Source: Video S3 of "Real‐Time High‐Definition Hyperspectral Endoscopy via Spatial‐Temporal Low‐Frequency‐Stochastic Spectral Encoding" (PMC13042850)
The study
The authors build an endoscope (HeldSee) that lights tissue in turn with three filtered white LEDs, records with a colour camera, and uses a neural network to reconstruct a 420-750 nm reflectance spectrum at each pixel. They test it on organs of living mice.

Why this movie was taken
It is the photodynamic therapy test. The ear of a 6-8-week-old BALB/c mouse is lit with a 633 nm laser (130 mW/cm2) 30 min after tail-vein injection of the photosensitizer HPD (20 mg/kg); a notch filter keeps laser light out of the images. No fluorescent marker is used: both maps are calculated from the spectra using a light-transport model. Left, blood oxygen saturation (colour bar 0 to 1); right, relative blood volume (0 to 0.05). Blue is low, red is high; the uniform dark area around the tissue carries no data. The printed clock, in minutes, runs from 0.00 to 19.93. No scale bar is shown.

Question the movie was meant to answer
How do blood oxygen saturation and relative blood volume behave across the ear over time during treatment, if they change at all?

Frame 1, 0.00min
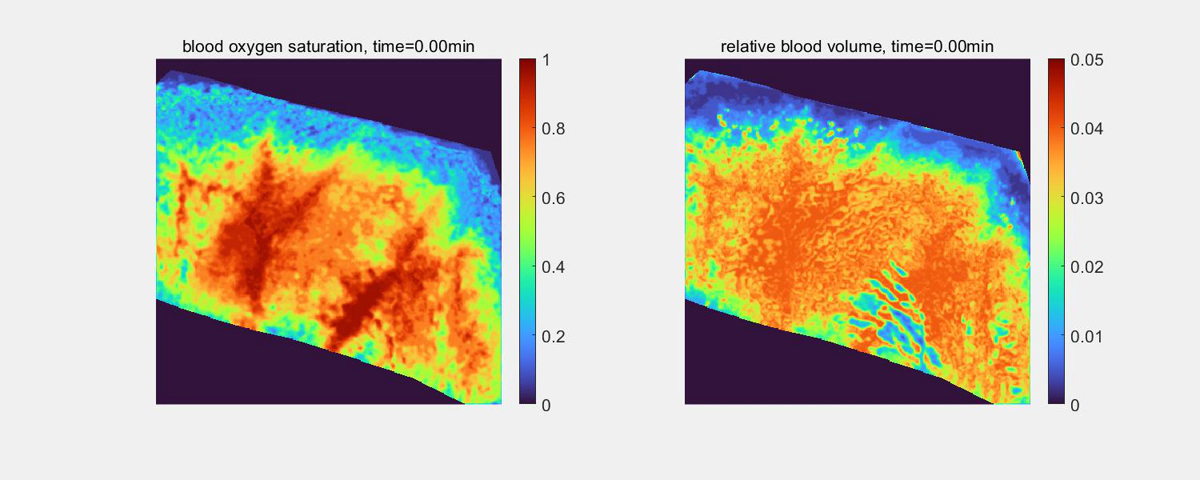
The mouse ear is a thin sheet of skin and cartilage in which arteries and veins run out from the base and branch into capillary beds, where haemoglobin unloads oxygen. Saturation in each region reflects the balance between arterial delivery and tissue use, while blood volume reflects how much blood the vessels hold. Thirty minutes after injection, HPD is probably still largely in the plasma and vessel walls. At 633 nm it should pass energy to oxygen, making singlet oxygen, so treatment can consume oxygen directly and, as known from other work, damage endothelium, constrict vessels and trigger clotting.

At time zero the ear looks well perfused. Branching trunks carry blood at about 0.9 saturation or higher, suggesting arterial supply, and the tissue between them sits near 0.7-0.85, as expected where capillaries and venules contribute. Relative blood volume is about 0.035-0.04 through most of the ear. Values pile up just below 0.041 with almost none above, so the model may be at a ceiling and could hide early blood loss in the fullest vessels. Toward the outer margin, volume falls below about 0.01 and saturation to about 0.2; the vessels there are probably sparse, though saturation is poorly constrained where there is little haemoglobin. The striped low-volume patch overlies a highly saturated trunk, so it is more likely a model-fitting error than bloodless tissue.

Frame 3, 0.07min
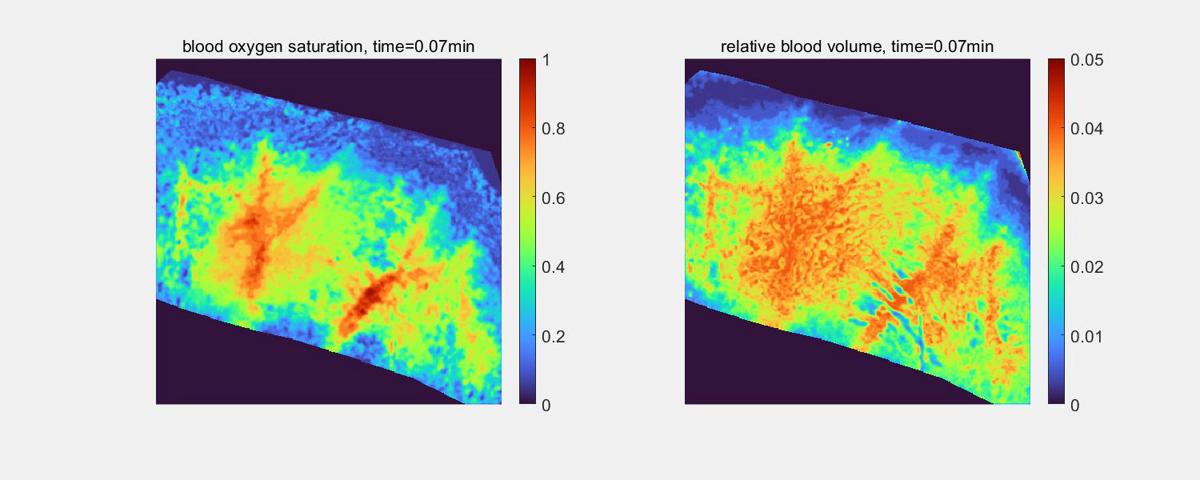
The ear's blood loses oxygen within about four seconds, faster than clotting would be expected; in mouse-ear tumours treated with a different vascular sensitizer, clots began within about 25 s and feeding arteries closed at about a minute [PMC2858664]. Between the trunks, saturation falls from roughly 0.7-0.85 to 0.4-0.65, mostly in the first two seconds. The left trunk drops from about 0.9 to 0.75, while the right trunk's thick segment still holds about 0.75-0.9, as expected if fresh arterial blood keeps replacing what is lost. Singlet-oxygen reactions probably consume oxygen here, with haemoglobin unloading more to compensate, if the laser has just come on. However, window-chamber vessels lit at 100 mW/cm2 after a related porphyrin lost only about 10 saturation points per minute on average [PMC12946672], so a fall of about 17 points across the tissue in two seconds may be partly a change in illumination.

Blood volume falls less, from about 0.036-0.039 to 0.03-0.037 between trunks, which now stand out. This could be early constriction of small vessels, but a shift affecting the spectral fit could also contribute, since even the blood-poor margin drops abruptly, from about 0.19 to 0.10. The striped patch shrinks to reveal a blood-rich trunk, supporting the fitting-error reading.

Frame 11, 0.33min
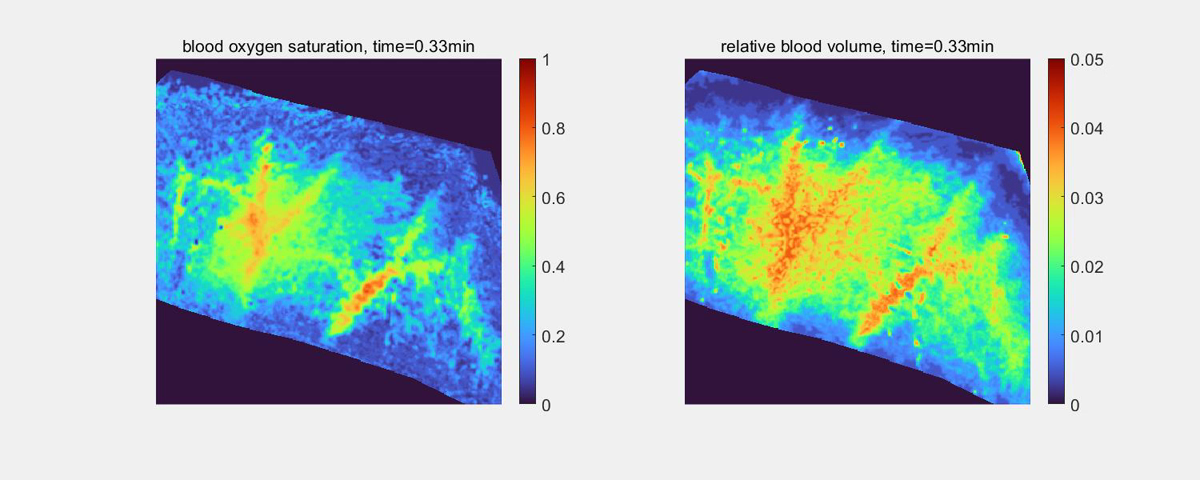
The ear keeps losing oxygen over these sixteen seconds, more slowly and unevenly than at first, and the vessels farthest from the trunks lose most. Blood beside the left trunk still holds about 0.5 saturation, but between the trunks it falls to about 0.3-0.4, and beyond the right trunk much of the tissue drops to 0.25-0.3. The oxygenated territory thus shrinks back toward the trunks, as expected if oxygen is used along the route faster than inflow replaces it, probably by photochemistry on top of normal respiration.

The trunks stay blood-rich at about 0.035-0.038, while volume between them slips to roughly 0.024-0.029. Small vessels may be narrowing, but they are far from empty. Slowed flow could also desaturate the blood, and volume alone cannot reveal it.

Saturation is almost level from 0.13 to 0.30 min, then falls by about 0.08 across the whole ear in the last two seconds, with volume dropping too. The right trunk goes from about 0.75-0.8 to 0.6-0.75 and the left core from about 0.7 to 0.64. A step shared by all regions is more likely a measurement shift than a local change in delivery, although it also coincides with the clearing of the striped fitting error.

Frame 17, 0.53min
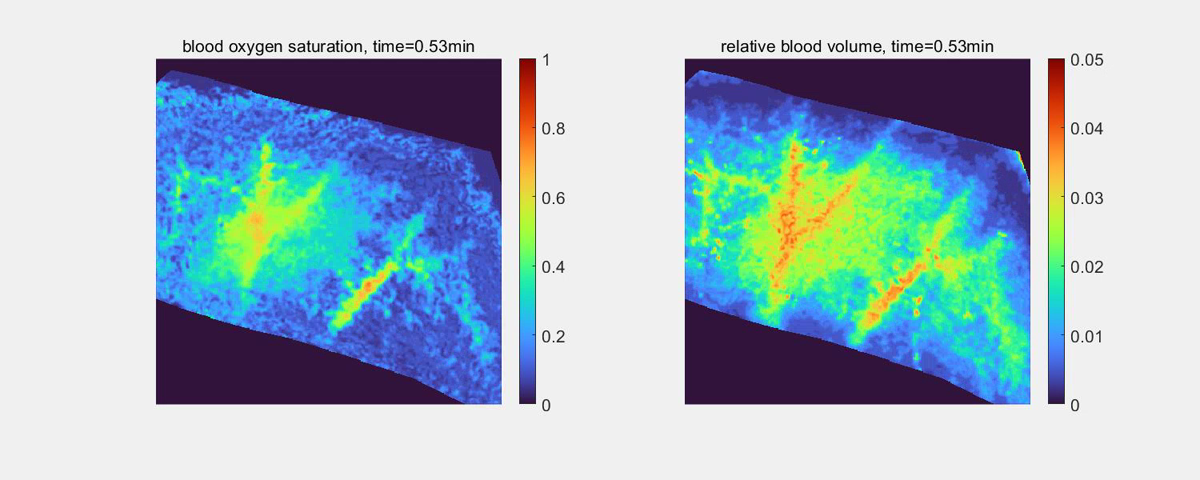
The ear's blood is still losing oxygen, and the loss now reaches clearly into the branches themselves. The right trunk's thinner continuation falls from about 0.45 saturation to 0.3 and its side branch from about 0.5 to 0.4, while its thick segment still holds about 0.6. If blood runs from thick to thin, it is being stripped of oxygen along the way. The continuation's blood volume also slips, from about 0.031 to 0.026, so its desaturation is larger than its emptying; oxygen use outrunning delivery, slower flow and some narrowing could all contribute.

Tissue beside the left trunk drops to about 0.4, between the trunks to 0.2-0.3, and beyond the right trunk mostly to about 0.15-0.2. Blood volume between the trunks falls from about 0.024-0.029 to 0.021-0.024, consistent with small-vessel narrowing or reduced filling. The decline is uneven: the trunks waver from moment to moment, and both maps drop together in the last two seconds, so that final step may be partly a measurement shift.

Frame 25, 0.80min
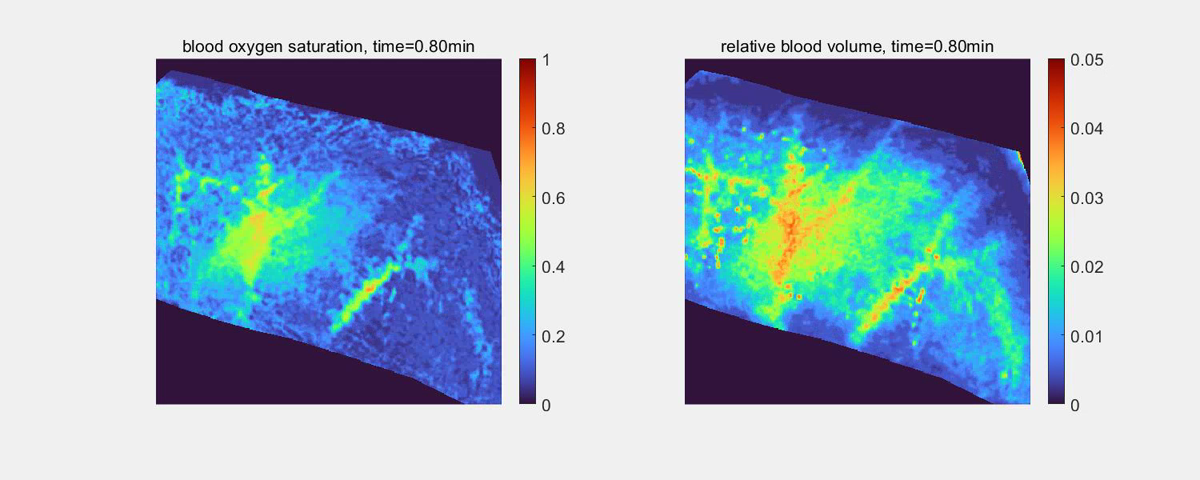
The ear's vessels now diverge: the right trunk's territory loses both oxygen and blood, while the left trunk's core largely holds. The right trunk falls to about 0.45-0.55 saturation, and its continuation and side branch to 0.1-0.3. In the tissue beyond, saturation is about 0.1 and blood volume slips from about 0.019 to 0.014. The trunk's own volume eases from about 0.035 to 0.031 and the continuation's from 0.026 to 0.02, so early constriction or reduced filling is now more plausible there. In mouse-ear tumours, another vascular sensitizer closed the feeding arteries after about a minute of light [PMC2858664], so this timing is reasonable. A drifting spectral fit could look similar.

The left core stays near 0.55, with blood volume around 0.03, but its upper trunk drops to about 0.43 and its oblique branch to about 0.3, so the oxygenated zone contracts around the core. Better inflow or a weaker laser dose could explain this; the maps cannot separate them.

Saturation briefly rebounds at 0.57 min before falling again, supporting the view that the previous final drop was partly measurement shift.

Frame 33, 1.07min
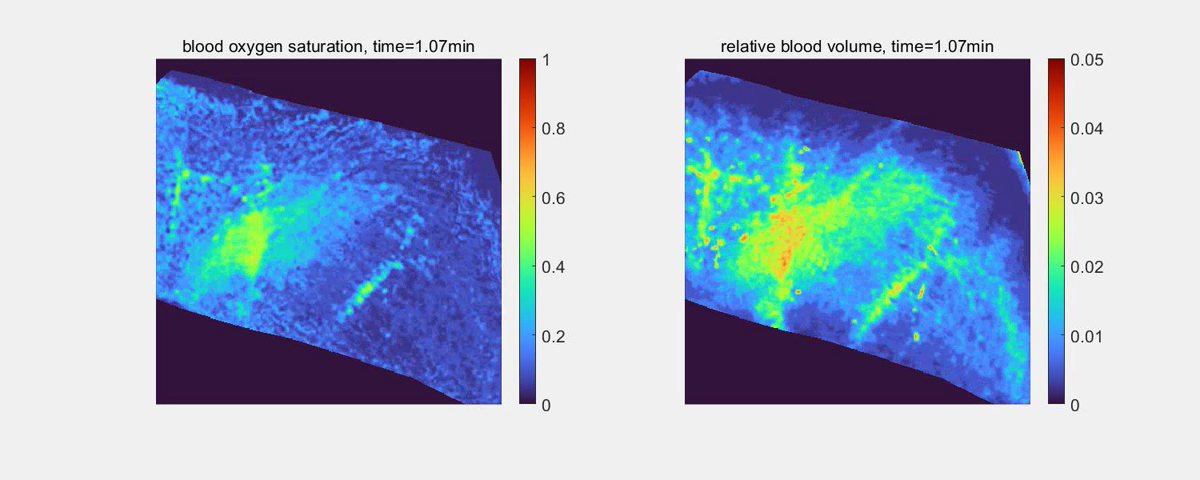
The right trunk keeps losing oxygen and blood together, and the left trunk's core, which had largely held, now declines too. The right trunk falls stepwise from about 0.45-0.55 saturation to 0.2-0.35 and breaks into patches, while its blood volume drops from about 0.03 to 0.02-0.025. Its volume trace also thins and stays thin, strengthening the case for constriction or reduced filling. Clotting is possible but cannot be seen here, and a drifting fit remains an alternative.

The left core slips to about 0.45-0.5 saturation and roughly 0.029 blood volume, and its branches fade into the surrounding tissue. The vessel near the far edge still holds up to about 0.015 blood volume but becomes almost indistinguishable from its surroundings at about 0.1 saturation, so it is deoxygenated rather than empty.

The blood-rich zone shrinks on the side facing the right trunk's thick segment but persists as a band. It runs from the left core beside the oblique branch and into the capillary bed between that branch's tip and the right trunk's continuation, where volume holds at about 0.019, against about 0.01 at the branch's tip. Saturation falls along the band from about 0.28 near the core to 0.15 in the bed. Small vessels may empty less there, or uneven laser dose could shape the band.

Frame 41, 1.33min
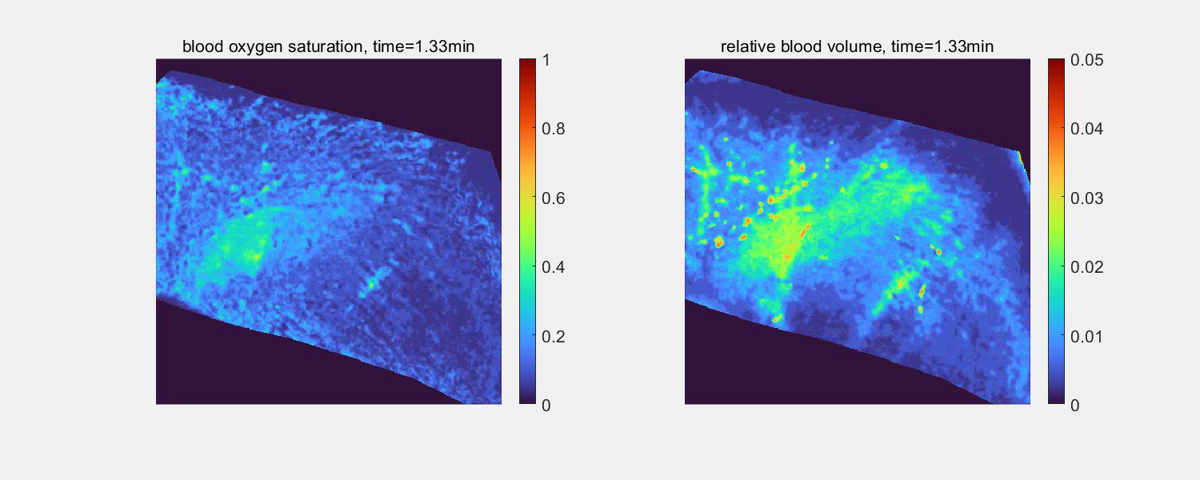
The ear's vessels now lose oxygen and blood on both sides, and even the best-supplied core is failing. The left core falls from about 0.45-0.5 saturation to 0.32, and its blood volume slips from roughly 0.029 to 0.024. The band beside the oblique branch drops from about 0.28 to 0.2 saturation and from 0.023 to 0.018 blood volume. Its far end, in the capillary bed beyond the branch's tip, keeps about 0.018 blood volume at only 0.15 saturation, so blood remains there but is not being re-oxygenated. Slowed flow or continuing photochemical oxygen use would explain that.

The right trunk shrinks to a short remnant at about 0.1-0.25 saturation and a shorter, patchier volume trace near 0.014-0.02. The far-edge vessel, which had been deoxygenated rather than empty, now fades below about 0.01 blood volume, so it is probably narrowing or filling less too.

The fall in the core steepens in the final two seconds, when both maps drop together, so that last step may again be partly measurement shift. The tiny high-volume spots beside the right trunk have no matching saturation signal and flicker, so they are more likely fitting errors than clots or leaked blood.

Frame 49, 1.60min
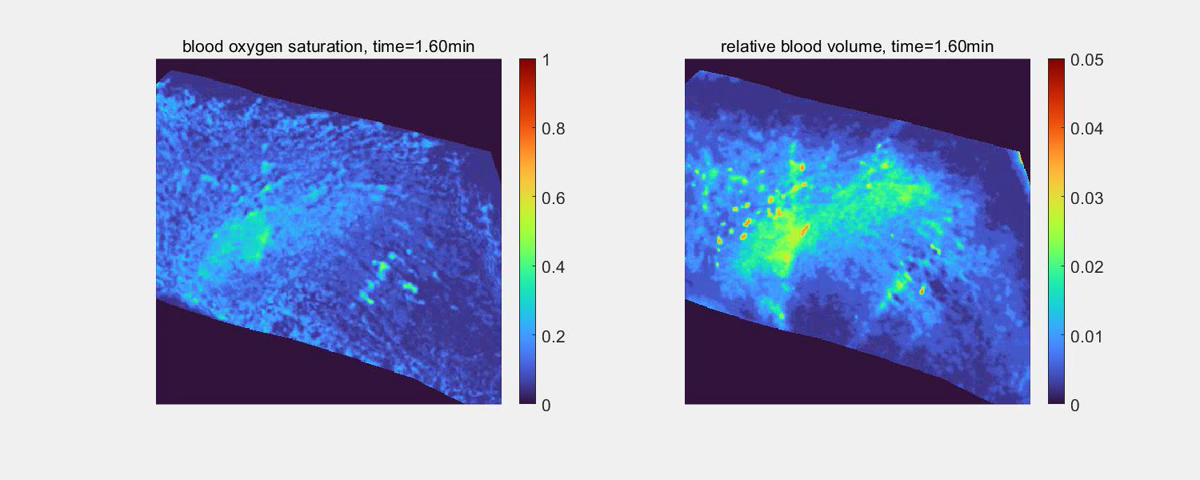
The ear's oxygen loss is slowing, probably because little oxygen remains to be removed: the left core slips only from about 0.32 saturation to 0.29, and the band beside the oblique branch holds near 0.2. The capillary bed at the band's far end still contains about 0.018 blood volume at 0.15 saturation, unchanged over the interval, so much of the remaining blood appears to stay in place without being re-oxygenated. Stalled flow or continued photochemical oxygen use could both do this.

The finer vessels beyond the left core, toward the side away from the right trunk, fade from about 0.019 to 0.015 blood volume, and the blood-poor area between the trunks widens. This fits continued small-vessel narrowing, but part of the fall comes in the final two seconds, so its size is uncertain.

Beside the right trunk, specks of saturation appear, one briefly reaching about 0.8 before dropping back. They lie among newly low-volume holes, the same mismatch as the early striped patch, so this is more likely fitting error than restored arterial flow, and saturation there is now unreliable.

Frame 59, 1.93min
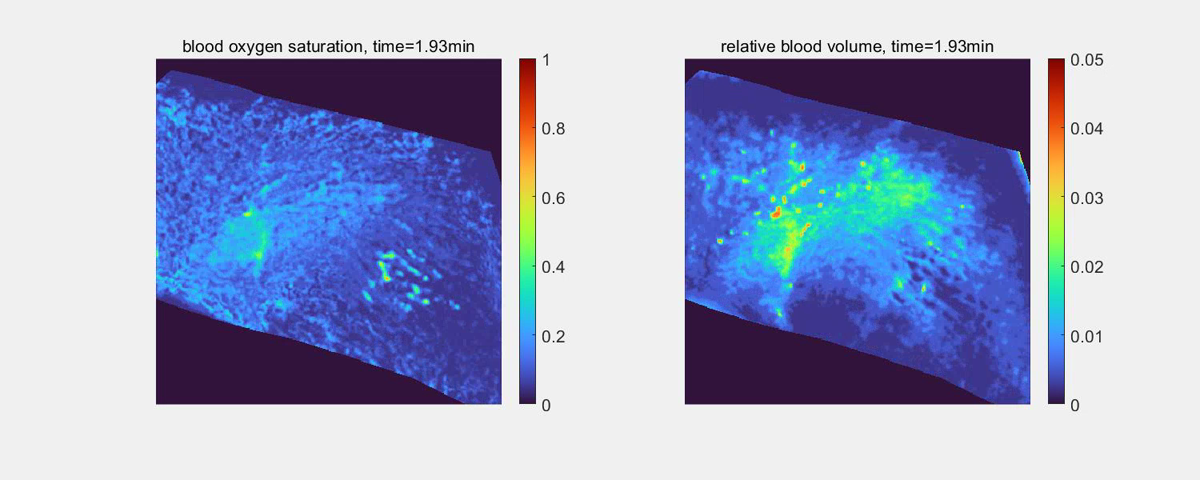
The left trunk's territory is now losing blood more clearly than oxygen. Tissue flanking its core, on the side away from the right trunk, drops from about 0.015 to 0.011 blood volume, and the core from about 0.022 to 0.02, leaving a narrow trace near 0.025. Much of this fall comes between 1.70 and 1.77 min and then persists, so it is more than flicker. Small vessels around the trunk are probably narrowing or filling less, although a drifting fit remains possible.

Saturation in the core slips only to about 0.25-0.3, and its highest values now run along an edge that matches the remaining blood-rich trace. The larger vessel may therefore still receive a little oxygenated inflow, or lose oxygen more slowly. The capillary bed beyond the oblique branch's tip stays near 0.15 saturation and 0.018 blood volume, losing nothing measurable, consistent with pooled or very slow flow.

The right trunk is reduced to isolated spots on the volume map. Its flickering saturation specks overlie the low-volume holes, where the two maps run opposite to each other, supporting fitting error rather than reperfusion.

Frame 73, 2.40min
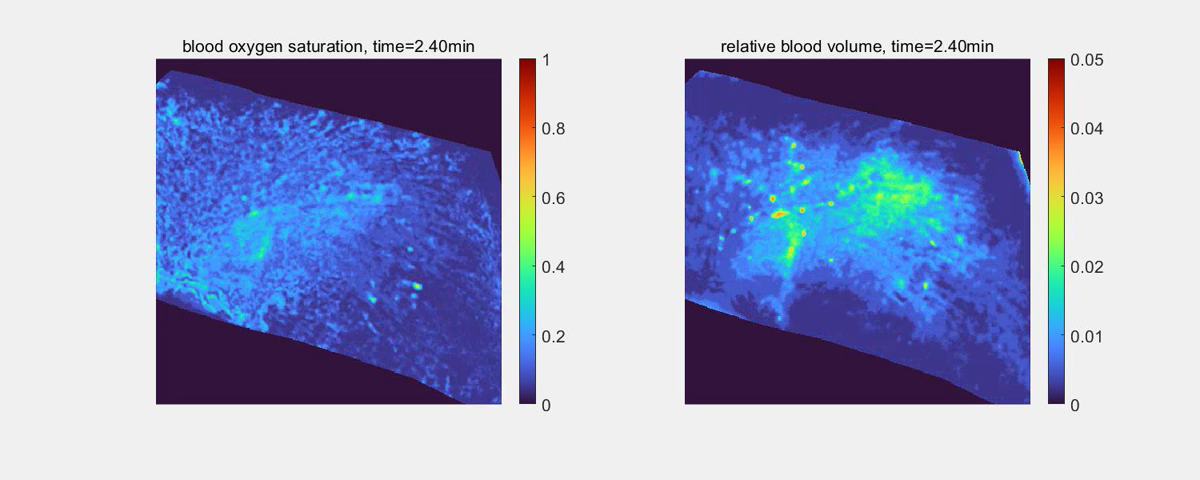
The left trunk's territory keeps losing blood, while the capillary bed beyond the oblique branch's tip holds on to its share. The left core falls steadily from about 0.02 to 0.015 blood volume and the tissue flanking it from about 0.011 to 0.009. The link between core and bed thins too, from about 0.0145 to 0.012, but the bed stays near 0.0185. Its saturation is only about 0.15-0.17, so this is probably deoxygenated blood that is trapped or draining very slowly while small vessels nearer the core narrow. Uneven laser dose or a drifting fit could also produce the contrast.

The core slips to about 0.23 saturation and now barely exceeds the link, so the suggestion of residual oxygenated inflow has weakened. Several high-volume spots around the left trunk stay in place, unlike the flickering ones. Packed red cells are possible, but fitting error is not excluded.

Beside the right trunk, most saturation specks disappear as the low-volume holes blend into their surroundings, again favouring fitting error over reperfusion.

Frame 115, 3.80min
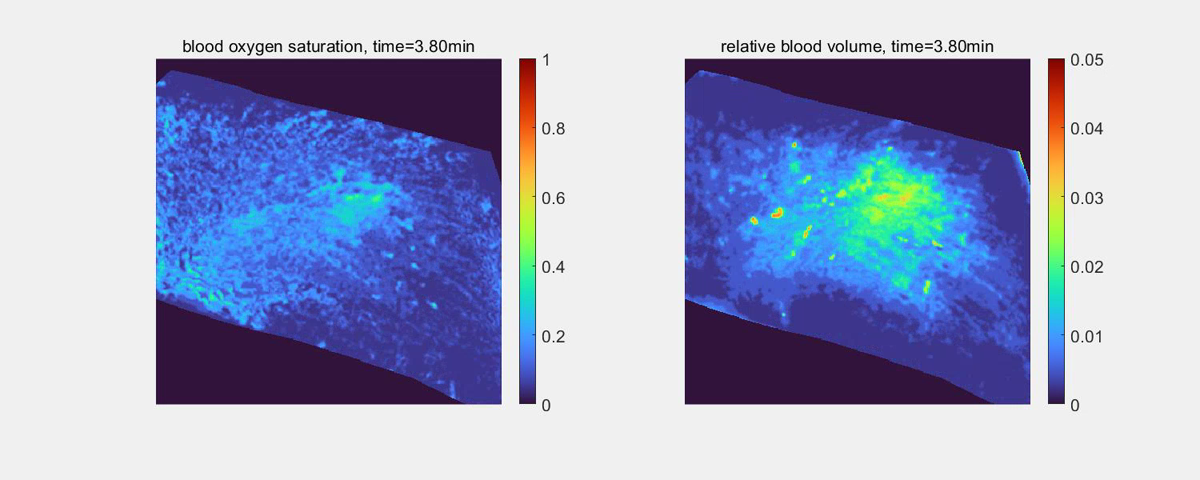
The ear's remaining blood is being redistributed: the capillary bed between the oblique branch's tip and the right trunk's continuation refills, while the left core fades after a brief pause. By about 2.6 min the bed's blood volume and saturation are both rising. By 3.80 min volume has gone from about 0.0185 to 0.022 and saturation from about 0.17 to 0.25, with points near 0.3-0.4, and the blood-rich patch spreads toward the right trunk's former territory. This growth means blood is entering, so trapped or slowly draining blood is not the whole story. Because oxygen rises with blood, some of the incoming blood is probably oxygenated, or HPD is consuming less oxygen as it bleaches. Vessel dilation, congestion behind blocked outflow or leakage through damaged endothelium could each raise blood volume; the maps cannot separate these, and a local fitting drift remains possible.

Meanwhile the left core holds near 0.015 blood volume until about 3.1 min, then falls to about 0.011, with saturation near 0.18, and its trace breaks into spots, consistent with narrowing or blockage. The trunk's stretch on the side of the right trunk's thick end is now almost bloodless, at about 0.005. One intense spot beside the core persists, but red-cell packing remains unproven.

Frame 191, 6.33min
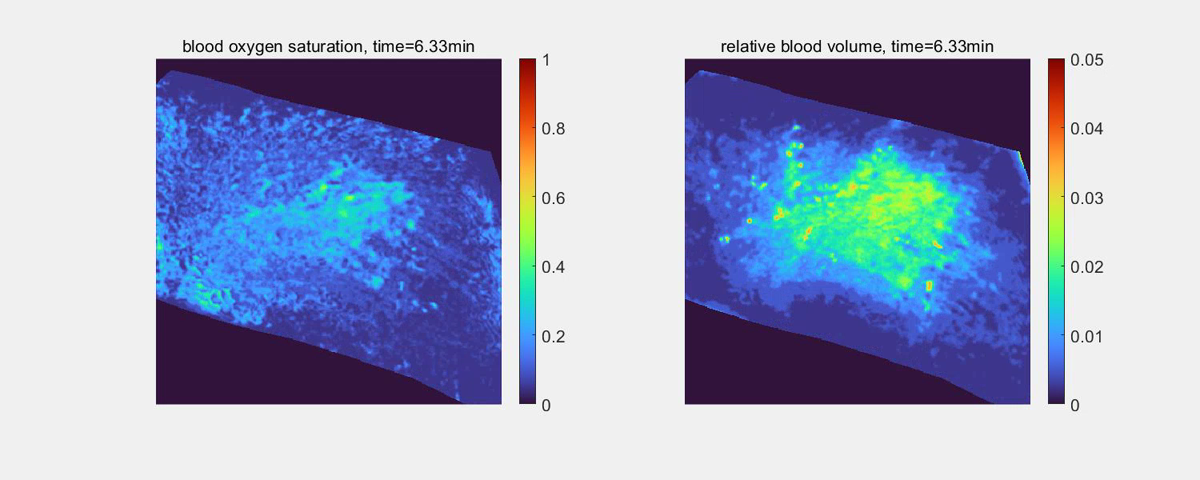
Blood keeps accumulating in the ear, and the filled zone spreads from the capillary bed in both directions, toward the left trunk and toward the right trunk's continuation. The link toward the left core rises from about 0.013 to 0.019 blood volume, mostly between 4.2 and 5.1 min, and the right side rises as much, from about 0.012 to 0.017-0.018. The oblique branch, which borders the patch, refills as well, to about 0.021. The upper left trunk regains some blood, from about 0.013 to 0.019, but the core barely does. The bed itself peaks near 0.024 at about 5 min and then eases slightly, so more tissue is filling rather than the fullest part filling further.

The new blood forms a broad patch rather than clearly redrawing the trunks, which fits congested small vessels or leakage through damaged endothelium better than reopened arteries. Saturation of about 0.2-0.28 also spreads across the patch, but stays well below the starting 0.7-0.85. Some oxygenated inflow or weaker photochemical consumption probably contributes; reflectance cannot tell blood inside vessels from leaked blood.

Several small, intense volume spots remain fixed for minutes and a few join them along the patch's edge. Packed red cells or tiny haemorrhages are possible, though local fitting error is not excluded. The outer margin stays blood-poor.

